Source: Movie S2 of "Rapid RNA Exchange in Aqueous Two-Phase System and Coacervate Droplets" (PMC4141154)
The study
The authors ask whether membrane-free droplets made by phase separation in water could serve as model protocells. They put fluorescently labelled RNA oligonucleotides into several droplet systems and use fluorescence recovery after photobleaching (FRAP) on a confocal microscope. There are no living cells.

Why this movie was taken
It is the representative FRAP recording for one system, 25% w/v DEAE-dextran (>500 kDa, cationic) with 25% w/v PEG 8 kDa in 100 mM Tris pH 8, at room temperature. Green is 5 µM RNA 15-mer carrying 6-FAM at its 5' end, so brightness reports labelled RNA that has not been bleached. A glucose oxidase/catalase mix was added to reduce photobleaching. A small region containing one whole droplet was bleached with a strong 488 nm laser, then imaged over time. Single panel; printed clock 0 to 590 s, 60 frames, about 10 s apart; scale bar 10 µm. Whether the 0 s frame precedes or follows the bleach is not stated. The identification follows the file number and caption; the clock range also resembles that given for another movie, of oleic acid vesicles.

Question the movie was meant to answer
How does the fluorescence of labelled RNA in and around a bleached droplet behave over time?

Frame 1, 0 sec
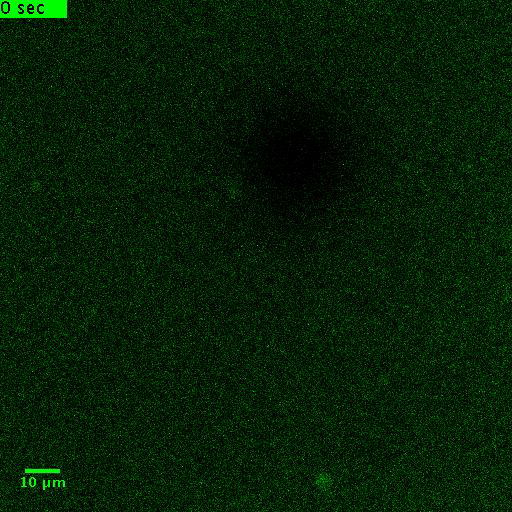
This is a cell-free mixture of two polymers that separate in water: PEG makes one phase and cationic DEAE-dextran the other, so droplets form with an interface but no membrane. The RNA 15-mer, a polyanion, should favour the DEAE-dextran phase by pairing its phosphates with the amines, but that attraction is reversible, and nothing but partitioning and viscosity holds an oligonucleotide in place. For a protocell this matters, because a compartment must keep its own RNA long enough to have an identity. Bleaching destroys the fluorescein without removing the RNA, so any returning signal must come from unbleached strands moving in, and its speed reports mobility and exchange.

The RNA already appears bleached at 0 s: a core about 15 µm across has almost no labelled RNA left, and the loss fades outward, still about half complete 16 µm from the centre. That soft, wide margin fits strands diffusing during the bleach, or spread of the laser, better than a droplet that excludes RNA, which should have a sharper edge. No droplet outline is visible in the dark zone. Elsewhere, a few faint spots, the clearest about 5 µm wide and roughly twice as bright as its surroundings, are probably droplets modestly enriched in RNA. Much labelled RNA thus lies outside them, a potential reservoir for recovery.

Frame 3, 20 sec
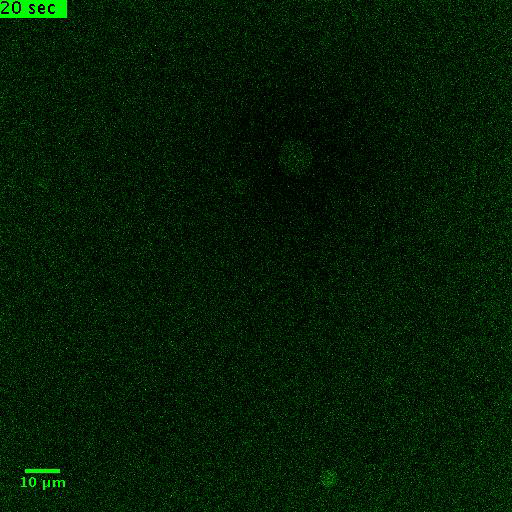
Unbleached RNA is already moving back into the depleted zone, and a droplet about 10 µm across now stands out there. At 10 s the core is only slightly less dark and shows no disk; by 20 s the whole disk is lit, with no bright rim, and about 2.4 times brighter than the dim halo around it. That contrast fits partitioning: incoming strands cross the membrane-free interface and gather among the DEAE-dextran amines, leaving the adjacent PEG-rich phase darker. Between 10 and 20 s the dark zone also becomes about 1.4 times wider and some 40% shallower, roughly as expected if bleached strands spread sideways while labelled ones replace them, and it shows that the depletion reaches well beyond the droplet.

The disk's abrupt appearance looks like a focus change, but the other droplets argue against one, since the smaller droplet near the edge keeps its size and brightness from 0 to 20 s. The first step itself is odd: from 0 to 10 s the halo scarcely widens and the other droplets move only about 0.4 µm, whereas by 20 s they have shifted about 1.2–1.6 µm more. The first two images may therefore lie closer together than the clock says. Exchange within tens of seconds is likely, but its rate cannot be read from this step alone.

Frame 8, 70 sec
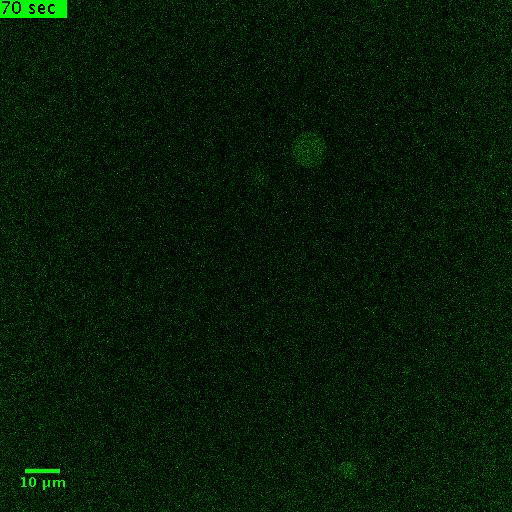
Unbleached RNA keeps entering the bleached droplet, and most of its visible recovery is over by about 40–50 s. The droplet brightens in shrinking steps from 20 to 50 s, then changes little to 70 s, while the dark halo fills in over the same period. The droplet is already about 2.4 times as bright as the adjacent phase at 20 s and 2.7–2.8 times by 50 s, so it stays close to its final partitioning while its surroundings refill. That suggests labelled strands cross the interface quickly, and that diffusion in from the wider PEG-rich phase largely sets the pace. The disk has no bright rim moving inward, so RNA probably mixes across it within about one frame interval, though noise could hide a weak gradient.

The droplet's diameter holds near 10 µm as it brightens, which strengthens the case for real influx over refocusing. The droplets drift the same way but not equally, the bleached one by about 4.5 µm and the others by about 6–7 µm, so flow must contribute, because stage drift would shift all alike. The smaller droplet near the edge and the background dim slightly, probably through imaging bleaching, so the plateau need not mean complete exchange.

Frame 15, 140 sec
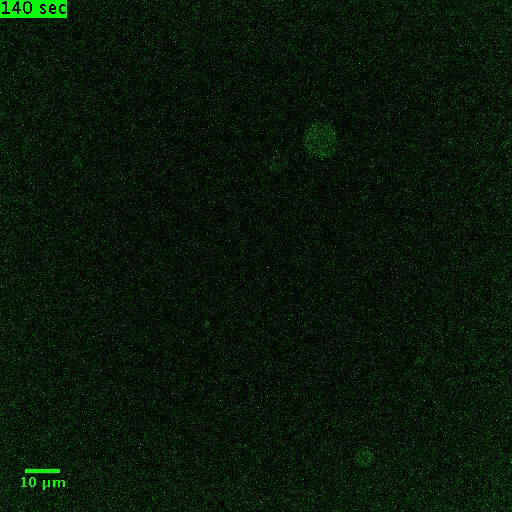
The labelled RNA now appears close to a steady distribution: from 70 to 140 s the bleached droplet stays evenly lit, about 10 µm across, and brighter than its surroundings, with no further clear rise. Strands are probably still crossing the interface both ways, but once the labelled fraction is similar on both sides, this exchange is balanced and FRAP cannot show it. The lasting contrast then reports partitioning into the DEAE-dextran, not retention of particular strands. The droplet loses only a few percent of its signal while the wider field loses about a tenth, probably to imaging bleaching, so a small, slow residual recovery could be hidden here.

The droplets remain separate, with no fusion. The bleached droplet again lags, moving about 4 µm while its faint neighbour and the smaller droplet near the edge each move about 6 µm. Slow flow is likely, with the larger droplet perhaps at a different height or held back by the glass. Such flow could also have helped resupply RNA.

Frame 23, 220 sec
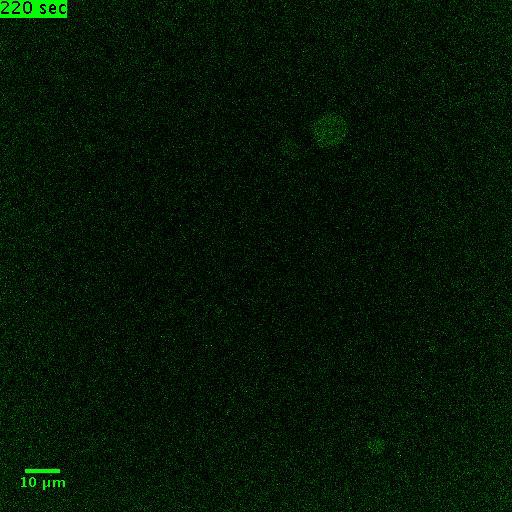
The RNA stays near its steady distribution: the bleached droplet remains evenly lit, about 10 µm across, and brighter than the PEG-rich phase, with no further clear recovery. Imaging bleaching probably now outweighs any residual influx, because the background dims slightly and is darkest mid-field rather than around the bleached droplet. Fresh strands diffusing in from outside the scanned area could keep the margins brighter. Uneven illumination could contribute, but the contrast between mid-field and margins has grown since the start, so a fixed illumination pattern alone does not explain it. That the droplet's contrast persists while the surroundings dim fits continued partitioning with exchange, but does not prove it, since both phases are being imaged.

The flow carrying the droplets is slowing by about a fifth and beginning to turn: the bleached one moves about 4 µm and the others roughly 5–5.5 µm. Its faint neighbour has closed in by 1–2 µm but remains separate. If they share a height, they could eventually touch and merge, since no membrane would prevent it; if not, they may simply pass.

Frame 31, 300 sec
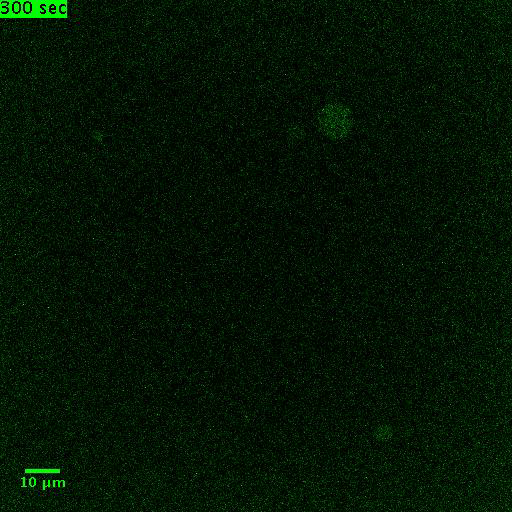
The RNA distribution has not visibly changed: the bleached droplet stays evenly lit, about 10 µm across and brighter than the PEG-rich phase, with no second, slower rise in fluorescence. The preference for the DEAE-dextran phase therefore persists long after the early recovery. The slight further dimming of droplet and surroundings is probably imaging bleaching, so a small immobile fraction of RNA can be neither shown nor excluded.

What does change is the flow carrying the droplets, which seems to be weakening. Over 80 s the bleached droplet moves about 3 µm and the others 4–5 µm, slightly less than over the previous 80 s, as if motion left from sample loading is dying away in a viscous mixture. The faint neighbour now moves more past the large droplet than toward it: their centres stay about 12 µm apart, with no contact. That makes the merger I raised earlier less likely, at least for now.

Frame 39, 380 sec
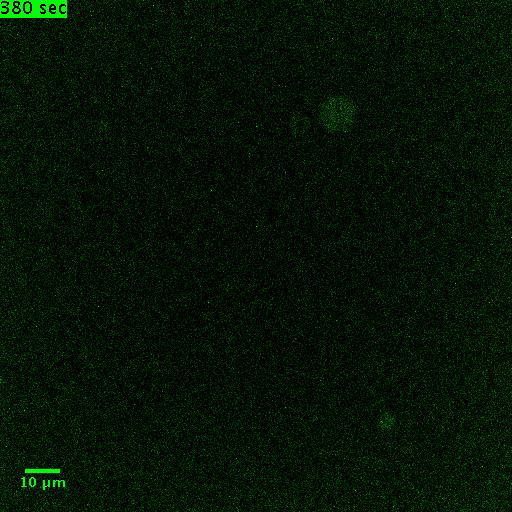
The RNA distribution is still holding: the bleached droplet stays evenly lit, about 10 µm across, and brighter than the PEG-rich phase, with no late rise in signal. It now looks about as bright as the smaller droplet near the edge, which lay far from the bleach, having been about a fifth dimmer just after the early recovery. That suggests both draw on a shared, exchanging pool of RNA and that much of the lost signal was replaced. It cannot give a recovered fraction, because the small droplet has meanwhile drifted from the bright margin toward the dimmer mid-field, and droplet size, height and imaging bleaching also affect brightness.

The flow keeps weakening, as I suggested: over 80 s the bleached droplet moves about 2 µm and the others roughly 3–3.5 µm. It is also turning, because the component that dominated early on has nearly faded while the one at right angles persists. The bleached droplet still lags as everything slows, which fits a shear flow with droplets at different heights, or drag from the glass. The faint neighbour's centre is now about 12 µm away, but the two remain separate. Its apparent width has grown from about 5 to 6 µm since the first minutes, as if the focal plane first cut only its cap and now cuts nearer its middle.

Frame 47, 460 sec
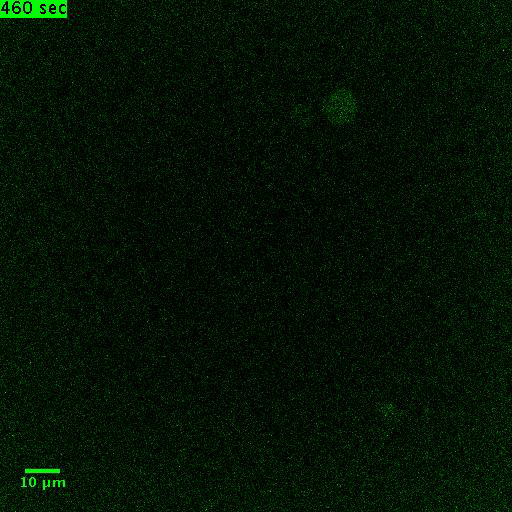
The RNA distribution has not visibly changed in the bleached droplet: it remains evenly lit, about 10 µm across, and brighter than the PEG-rich phase, while both dim slightly, probably from imaging bleaching. The droplet therefore keeps its enrichment in RNA even though the early recovery suggests that individual strands come and go within about a minute. For a protocell this difference matters: in other membrane-free droplets RNA also exchanges within minutes, whereas prebiotic RNA replication is expected to take hours to days (PMC11338219), so strands this mobile would probably be shared with the surroundings before they could be copied.

The flow is now weakening only slightly. Over 80 s the bleached droplet moves about 2 µm and the small droplet near the edge about 3 µm. What remains runs almost at right angles to the early drift, so the initial motion seems to be dying away over a slow, sustained flow or stage drift. The faint neighbour stays about 11.5 µm away, centre to centre, with no contact or fusion. Its centre may be turning dimmer than its rim, though noise leaves this uncertain.

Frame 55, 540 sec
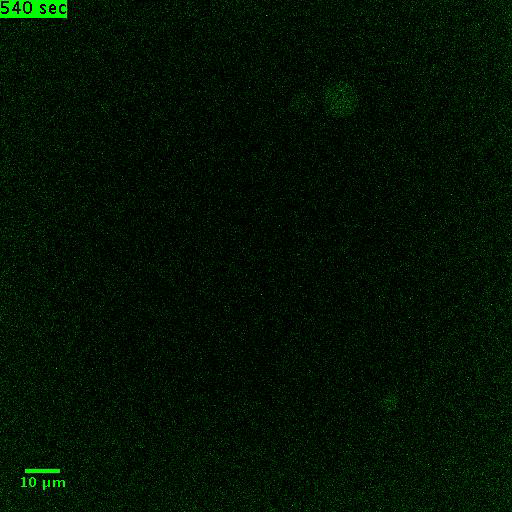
The RNA distribution has not visibly changed in the bleached droplet, which remains evenly lit and brighter than the PEG-rich phase, its brightness varying no more than the noise. Partitioning therefore holds at a late stage when each strand has probably had time to exchange many times, if the early recovery is a fair guide.

The bleached droplet keeps its size, about 10 µm, and so does the small one near the edge, at about 5 µm. Because DEAE-dextran is unlabelled, this argues only against large net transfer between droplets; individual polymer chains could still exchange unseen. The faint neighbour behaves differently. It now measures about 6.5 µm, and its RNA signal forms a ring around a dimmer core, which the other droplets lack. It may hold a PEG-rich pocket that was there all along and is being revealed as the focal plane nears its middle, or the pocket may have formed or grown during the recording.

The bleached droplet still lags in the flow: it moves about 2 µm, the neighbour about 3 µm and the small droplet about 2.5 µm. The neighbour is drawing alongside, about 11.5 µm away between centres, without contact.

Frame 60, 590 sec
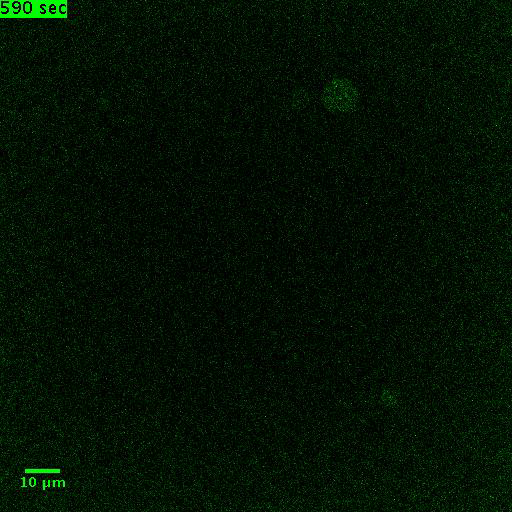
The RNA ends the recording near its steady distribution: from 540 to 590 s the bleached droplet stays evenly lit, about 10 µm across and brighter than the PEG-rich phase, with no change beyond noise. Over the whole movie, RNA signal returned mostly within about 40–50 s and then levelled off for nine minutes, the droplet holding at about 2.7 times the brightness of the phase beside it. This fits mobile strands that cross a membrane-free interface and are enriched by partitioning rather than trapped. Without a clear pre-bleach frame, and with the first interval perhaps shorter than its clock, neither the recovered fraction nor an exact rate can be read.

The faint neighbour keeps its ring of RNA around a dimmer core, so the feature is not a single-frame flicker.

All three droplets now move a similar 1–1.5 µm in the same direction, so uniform flow or stage drift could explain this interval. The neighbour remains 11–12 µm away, centre to centre, and no fusion occurred.

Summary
PEG and cationic DEAE-dextran separate in water into droplets without a membrane. RNA, a polyanion, probably collects among the dextran's amines through weak, reversible pairing; neither polymer is labelled, so calling the bright droplets the DEAE-dextran phase is an inference. At 0 s bleaching had already left a core about 15 µm across almost without labelled RNA, in a soft-edged zone about 33 µm wide at half depth. By 20 s a droplet about 10 µm across stood out inside it, and by about 40–50 s most of the visible recovery was over, while the surrounding halo filled in over the same period. The simplest reading is that unbleached strands diffused through the PEG-rich phase, crossed the interface and partitioned into the droplet. From 70 to 590 s the RNA stayed near a steady distribution: the droplet remained evenly lit and about 2.7 times as bright as the adjacent phase, while the field dimmed by about a third, probably from imaging bleaching. A slowing, turning flow, perhaps with stage drift, carried the bleached droplet about 18 µm and the others about 24–25 µm between 70 and 590 s, and no fusion occurred.

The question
Labelled RNA returns to the bleached droplet within tens of seconds, spreads through it and then stays enriched there. This movie answers the question partly. The 0 s frame shows the loss, the 20–50 s frames show the return, and 70–590 s show the plateau. The bleach covered the whole droplet, so recovery requires labelled RNA from outside and supports exchange across the interface. The rate and recovered fraction remain open: no clear pre-bleach frame exists, the 10 s sampling is coarse, the first interval may be shorter than its clock, and imaging bleaching lowers the plateau. The surroundings were bleached too, so the curve mixes outside diffusion with entry.

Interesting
1. The droplet was already about 2.4 times as bright as the adjacent phase at 20 s, close to its final 2.7, while the halo was still filling. Supply through the PEG-rich phase, rather than interface crossing, probably sets the pace. The spread of the dark zone from 10 to 30 s suggests diffusion of the order of 10 µm²/s, below what is expected for a 15-mer in water, probably because the polymer solution is viscous. Confidence is moderate for the order of magnitude, as flow and few frames limit it. Bleaching spots of several sizes in each phase, and part of a droplet, would test it.

2. Mid-field dims more than the margins, from about 0.88 to 0.65 of their brightness, while the droplet stays enriched. Scanning may deplete the labelled pool as fresh strands enter from outside; a fixed uneven illumination would not give a growing difference, though uneven bleaching could. Confidence is moderate. Varying laser dose and scan area would separate them; mixing droplets preloaded with two RNA colours would test exchange directly.

3. The faint neighbour moved from about 16 to 11–12 µm from the bleached droplet's centre without contact, and its apparent width grew from about 5 to 6.5 µm as its RNA signal became a ring around a dimmer core. It may enclose a PEG-rich pocket, either revealed as the focal plane neared its middle or newly formed. The bleached droplet moved more slowly than all the others for most of the recording, which fits different heights in a shear flow, or drag from the glass. Confidence is moderate for the ring and low for its cause; z-stacks with labelled polymers and tracer beads would tell.

